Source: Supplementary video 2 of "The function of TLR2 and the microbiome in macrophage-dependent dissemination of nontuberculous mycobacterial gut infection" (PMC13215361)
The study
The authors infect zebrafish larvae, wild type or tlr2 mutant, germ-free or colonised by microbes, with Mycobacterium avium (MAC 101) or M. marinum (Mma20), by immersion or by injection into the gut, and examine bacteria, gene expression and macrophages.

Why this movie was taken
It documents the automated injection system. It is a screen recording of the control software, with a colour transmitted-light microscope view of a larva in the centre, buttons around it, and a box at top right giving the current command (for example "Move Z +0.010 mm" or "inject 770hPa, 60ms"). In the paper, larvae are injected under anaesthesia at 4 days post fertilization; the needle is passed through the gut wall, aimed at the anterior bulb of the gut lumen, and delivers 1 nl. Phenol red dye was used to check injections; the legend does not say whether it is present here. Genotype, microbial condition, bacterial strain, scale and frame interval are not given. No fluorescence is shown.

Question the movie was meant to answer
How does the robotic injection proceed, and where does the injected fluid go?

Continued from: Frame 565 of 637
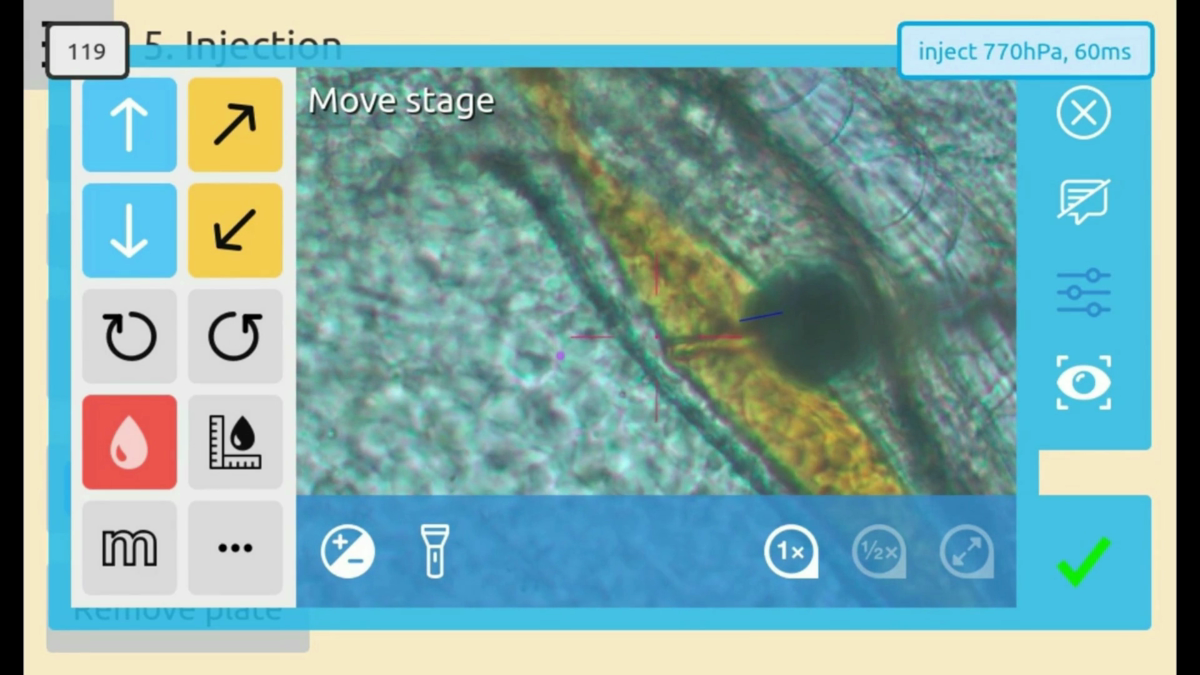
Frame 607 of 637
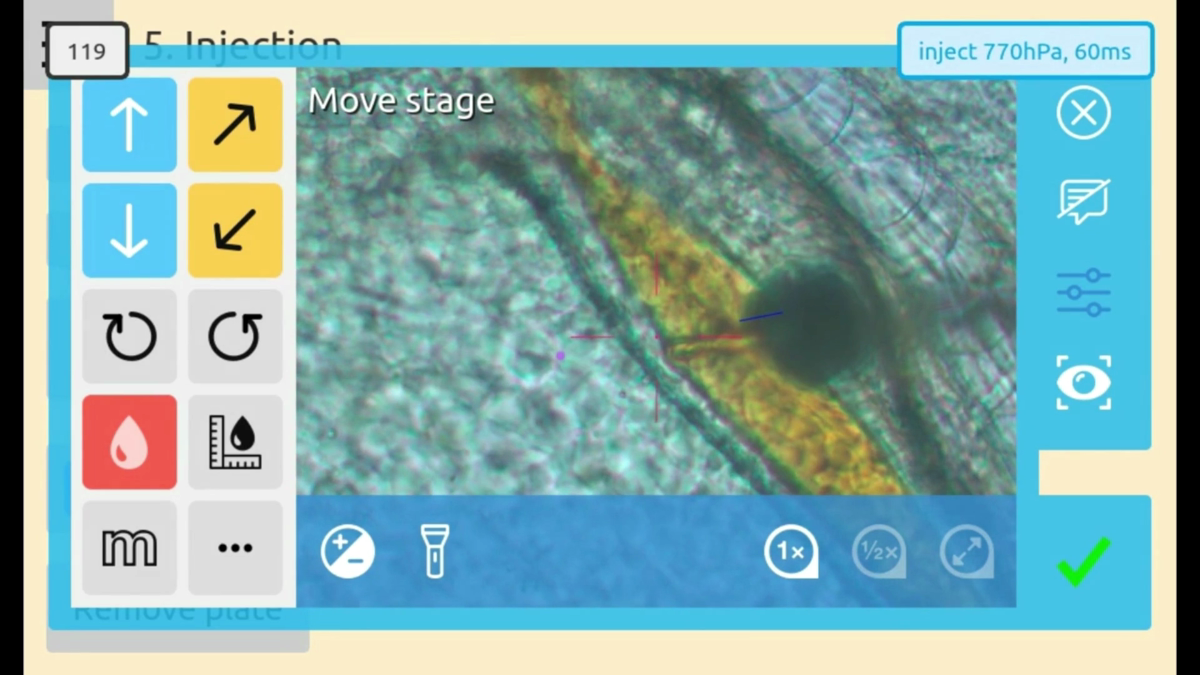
The filled gut holds its new shape, with the needle still in place. The tinted lumen keeps the same width, sharp borders and internal mottling, and the yolk margin does not spring back toward the needle. Fluid retained by an intact epithelium would look like this, whereas a substantial leak should blur the borders or tint the tissue around them; a slow leak, or one hidden behind the dark disc, could still be missed. Much of the interval repeats an almost identical picture, so the hold rests mainly on its start and on the renewed image at its end, which agree.

No peristaltic wave mixes or moves the fluid, and the muscle does not twitch. Anaesthesia explains the quiet muscle better than the quiet gut: in tricaine-treated larvae of 4 days, regular waves in the distal gut still pass about 1.4 times a minute (PMC8821699), so the interval may simply be too short to catch one. The abrupt arrival and this stillness support my reading that the pressure pulse, not gut motility, distributed the fluid. Retention after withdrawal, when the puncture must seal, remains untested.

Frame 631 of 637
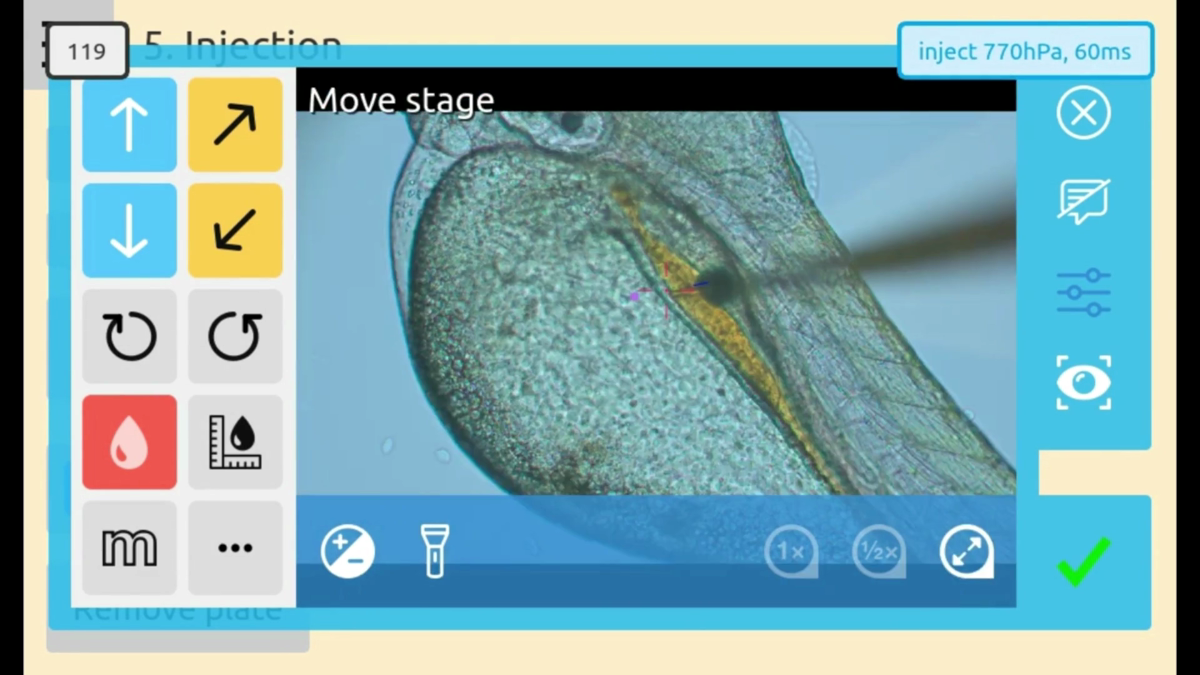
The injected fluid now proves to be confined to one long, narrow compartment, as expected for a gut lumen that has kept its contents. The view zooms out in two quick steps, so the gut only looks smaller; tissue and tint keep their arrangement, then hold still.

Seen against the whole yolk and segmented trunk, the tinted lumen is widest around the needle, tapers headward near the front of the yolk, and thins tailward along the yolk's dorsal border until it leaves the field. That shape fits an anterior bulb continuing into narrower intestine. The headward taper may mark the passage toward the oesophagus, perhaps held closed by muscle tone, while the tailward reach is unknown. My statement that fluid leaves the field at both ends applied only to the enlarged view.

Yolk, muscle and surrounding medium show no tint, arguing against a gross leak. The needle remains in place, so sealing of the puncture and the fate of any bacteria stay untested.

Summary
The larval gut is an epithelial tube between yolk and trunk muscle, closed enough to retain injected fluid yet soft enough to deform under a needle. Frame interval is unknown, so times are frame numbers. From frames 1 to 381 the passive, probably anaesthetised larva was carried, tested against the needle and refocused; all tissues moved as one block. A faint tint at the target during the first "in" steps (about 143–153), and again from about 327, was probably the needle's own filled end, recognisable as a capillary only at about 361–381. From 381 to 433 "in" steps drove the whole body onto the needle, and the gut-yolk boundary facing the point bent to more than twice its starting depth; by 443 the point lay near internal tissue. At 491 one further step closed the clearance and sharpened the kink. "Out" steps carried the body back and made the bend shallower (511, 533). At 551–553 a pressure pulse (770 hPa, 60 ms) abruptly filled a narrow compartment, very probably the lumen, with tinted fluid and pushed the yolk margin outward. The filled shape held at 607. At 631 the wider view showed fluid widest beside the needle, tapering headward and continuing tailward. No twitch or peristalsis was seen, and bacteria and macrophages cannot be seen here.

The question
The movie answers it partly: clearly for procedure and immediate fluid path, less so for exact entry and outcome. The robot aligns larva and needle (1–381), drives the larva onto the needle (417, 443, 491), eases it back (511, 533), then injects (command 551, fluid in place by 553). Fluid spreads both ways along a sharply bounded compartment whose position and shape fit the anterior bulb and adjoining intestine (565, 607, 631). Yolk, muscle and medium stay untinted, arguing against gross leakage. The moment of wall puncture is never resolved, because a dark disc hides the entry site. The disc moves with the body rather than with the glass point, so it is probably dimpled skin or a meniscus there. Volume, bacterial dose, tailward extent and sealing after withdrawal are not shown, and one larva cannot establish reliability.

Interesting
First, the yolk is strikingly large for 4 days post fertilization (1, 631). Yolk normally feeds larvae for about five days (PMC5701920), and the larva in the paper's Supplementary video 1 has a far slimmer yolk, although its age is not stated. The injected larva may be younger, or slow to absorb yolk; an effect of germ-free rearing is only a guess. Size is clear; cause is speculative. Staging and measuring yolk across conditions would test this.

Second, the fluid tapers headward near the front of the yolk (631). The oesophageal junction may be closed by muscle tone, helping retain the dose, though too little volume or overlying tissue could look similar. Confidence is moderate. Graded volumes of fluorescent dextran, with and without a muscle relaxant, would separate these.

Third, the gut-yolk boundary bends locally at the point as the larva is driven on (381–433), kinks on contact (491), and relaxes partly on withdrawal (511–533). The needle may have pressed the far gut wall, stressing or nicking epithelium opposite the entry. Local deformation is fairly certain, because it remains after the movement of the whole body is subtracted; injury is a guess. Membrane-labelled epithelium, a leak tracer and macrophage imaging after bacteria-free injection would show whether needle damage itself recruits macrophages, a potential confounder for tlr2 comparisons.

